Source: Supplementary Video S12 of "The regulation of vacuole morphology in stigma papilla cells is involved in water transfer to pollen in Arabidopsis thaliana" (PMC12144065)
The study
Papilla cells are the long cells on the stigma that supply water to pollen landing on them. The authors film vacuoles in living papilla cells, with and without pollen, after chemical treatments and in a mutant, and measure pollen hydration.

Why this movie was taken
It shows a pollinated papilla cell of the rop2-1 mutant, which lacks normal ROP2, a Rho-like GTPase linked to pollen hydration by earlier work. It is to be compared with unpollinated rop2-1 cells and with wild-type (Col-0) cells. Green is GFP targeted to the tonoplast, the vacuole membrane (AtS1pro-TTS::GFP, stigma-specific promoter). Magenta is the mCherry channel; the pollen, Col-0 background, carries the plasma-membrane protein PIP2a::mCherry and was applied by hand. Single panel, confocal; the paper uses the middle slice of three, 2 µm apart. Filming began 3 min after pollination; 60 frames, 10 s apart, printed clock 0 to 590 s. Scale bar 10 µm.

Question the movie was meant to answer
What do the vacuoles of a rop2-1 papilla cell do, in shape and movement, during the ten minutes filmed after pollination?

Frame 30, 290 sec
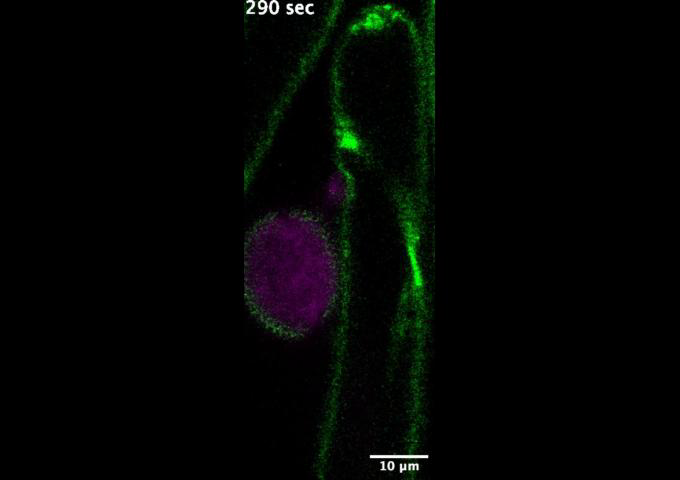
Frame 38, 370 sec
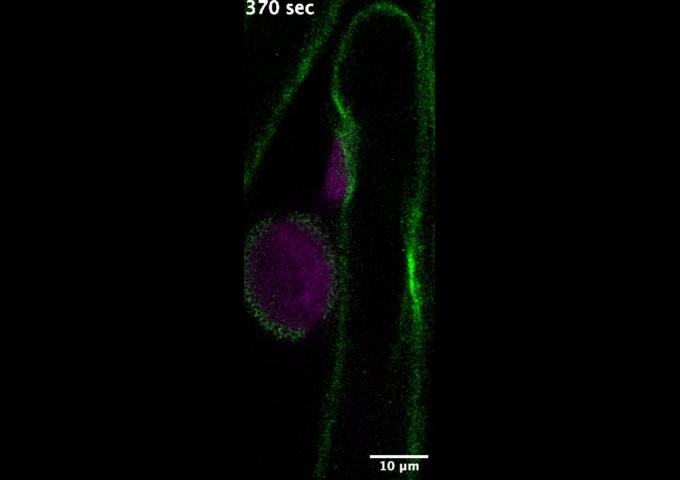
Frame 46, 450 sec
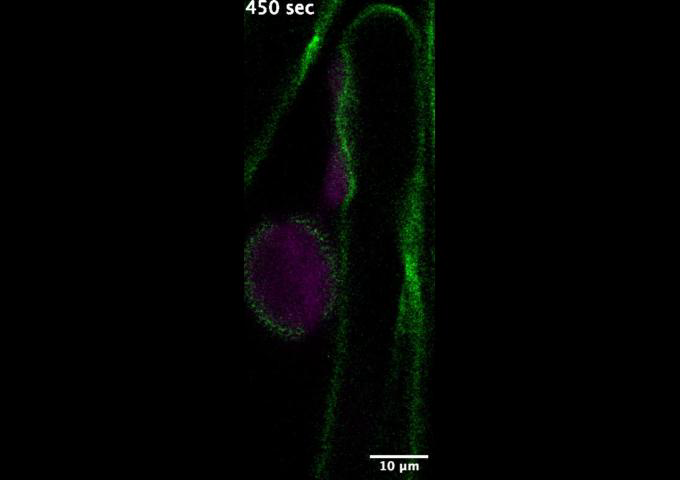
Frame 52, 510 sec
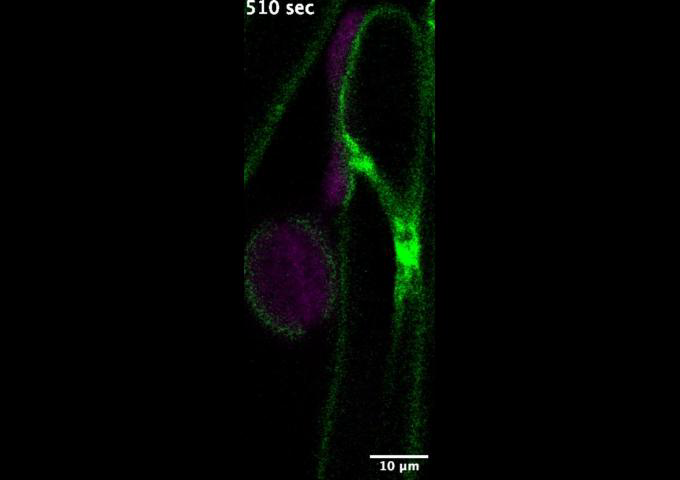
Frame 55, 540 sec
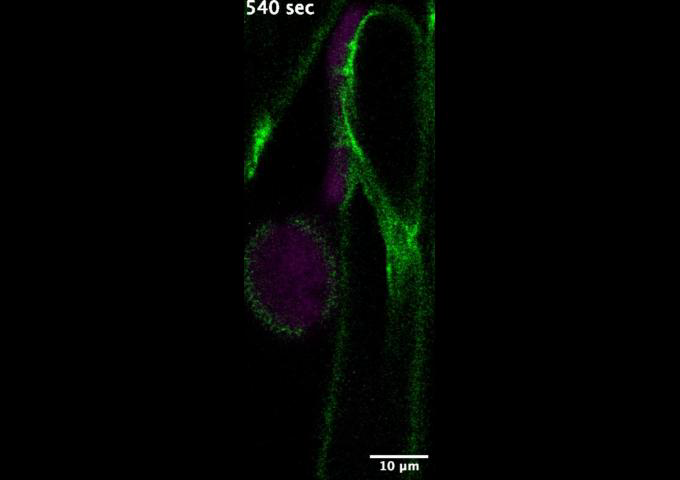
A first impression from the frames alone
The late transvacuolar bridge follows almost the same route as a faint haze seen 200 s earlier. Seen: at 280-290 s a faint oblique haze runs from near the clump by the tube toward the bright far-flank streak. It disappears. From 480-500 s a clear bridge joins nearly the same two places at a similar slope and stays to 590 s. Inference: the bridge may not be built anew. One strand or sheet, perhaps on a lasting actin track, could have been present all along, mostly outside this slice, and swung into the plane. This would change the reading of a vacuole that progresses from smooth to bridged.

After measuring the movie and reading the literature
Vacuole bridge returns to an earlier faint route
In the one cell filmed, a membrane bridge across the vacuole late in the movie runs at nearly the same slant and within a few micrometres of a faint band seen about three minutes before, but a single optical slice cannot tell whether one membrane fold drifted out of view and back or a new one formed.

What cannot be tested comes first. Whether this bridge existed before it was seen depends on the slices 2 µm either side, which are not released. The claim rests on 1 cell of 1 and three appearances in one slice.

The papilla cell starts with one smooth vacuole. From 240 s a bright focus of tonoplast appears on the flank away from the pollen, and the pollen tube shows against the other flank from about 260-280 s. At 280-290 s a broad, dim band crosses the lumen from a clump above the tube to that focus. It scores about 11 SD above baseline, where the highest frame reaches about 2. It fades, returns weakly at 390-420 s (3-5 SD, missed by the first reader), and from 470 s a thin line rises that becomes a thick bridge.

Averaged or full-strength fits run at 53-61° from horizontal until 510 s. Position is near, not identical: the bridge starts 3.5-4 µm closer to the cell base, comes within 1-2 µm of the haze route at 500-510 s, then steepens. The left ends differ by 2-5 µm, and the haze does not end at the tube. The observation is confirmed with "almost" taken seriously.

For one mobile fold: the shared slope, the wider and dimmer haze, and an apical membrane cap in this cell that moves sideways within about a minute. Against: nothing is detected on the route at 340-370 s, where a quarter-strength haze would have been seen; at 440-450 s nothing exceeds baseline, but the spike-in was not run there. The far focus wanders about 16 µm and almost vanishes at 410 s. Route intensity rises about 7-fold from 480 to 520 s. I put a persisting, thickening fold at about 50% and newly made bridges between the same two regions at about 40%.

No opened movie (0 of 3) shows haze, gap and bridge on one route. One, unpollinated rop2-1 (S11), shows a flank focus that holds its place for minutes and then ends a bridge. Nothing here can be assigned to pollination, ROP2, actin or the tube.

The paper marks the late border as a constriction at 8 min in Fig. 5b; its minute sampling skips the early haze. It counts borders as they appear in the movies and uses the medial slice. That single sections mislead about vacuole continuity is known, as are mobile strands and sheets. What remains is one timed example, and a caution about reading this one count.

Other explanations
(1) Separate bridges formed between the same two regions, about 40%. For: gaps in plane, basal shift, different left ends, brightening; two landmark regions would give a similar slope by geometry. In S11, 1 of 1 clear case, a bridge at 380-400 s arises from an upper-right focus that had held its place since about 150 s; its left end moved several µm up the flank first. Against: nothing specific; one slice cannot separate it from persistence.
(2) One unchanged strand merely swings into the plane (first reader's strong form), about 7%. Against: 7-fold brightening and swelling of the focus (peak 94 at 480 s to 186 at 510 s).
(3) Cell or stage drift in z, about 2%. Against: the outline and pollen keep their sharpness by eye while this route changes; no focus metric was run.
(4) Noise, compression or pollen bleed-through, under 1%. Against: z about 11 where baseline maximum is about 2. The mirror-slope control is not clean: z 12.2 at f29 against 15.2 on the route, 5.0 against 15.3 at f30, because a crossing line samples the same band; in the f29-30 average it is 3.5 against 9.8.
A lasting actin track is possible but untested: Fig. S1b shows actin at borders in unpollinated papilla cells; this movie has no actin channel.

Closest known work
Nearest opened: PMC1190192, 3-D reconstruction of tobacco-cell vacuoles: apparently separate vacuoles in one confocal section are one vacuole crossed by strands and sheets with gaps. Same: a single section misleads. Differs: tobacco suspension cells, not a timed reappearance.
PMC12144065 (source, opened): the same late border, called a constriction; not linked to earlier bands.
PMC4411111 (opened): Arabidopsis vacuoles with transient, highly mobile strands, sheets and bulbs and an actomyosin model; no stigma cells or recurring route.
PMC6801981 (abstract only): NET4A at constricted vacuole membrane, actin link.
Not opened: Ruthardt et al. 2005 (4-D strand dynamics in BY-2 cells, seen as a reference in PMC4411111) and Iwano et al. 2007 (B. rapa papilla cells, cited by the source; not found by search). Either may already cover recurring strands.
Left as new: one timed instance, in one papilla cell, of a border reappearing near an earlier route.

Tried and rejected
Averaging f35-38 and f44-46 for a faint continuous ridge: nothing above null. An apparent basal drift of best-fit position, 160→175→190→200→200→195 over 420-470 s, is not claimed: f44-46 amplitudes 1.6-2.1 lie inside the single-frame null (up to 3.0). Same-frame z is 7.7 and 8.7 at 320-330 s, as high as a quarter-strength spike, but amplitude there (2.5, 2.7) is within null, so presence is neither claimed nor excluded. Same-frame z had no formal baseline; f25-28 gave 2.7-5.7. Pollen-tube anchoring was dropped: haze and bridge meet the flank at different distances from the tube. A chance estimate for matching position was dropped: three appearances only, with ends near landmarks. My earlier draft said nine-fold brightening (a ratio of z scores) and counted S2 as a repeat; both are corrected.

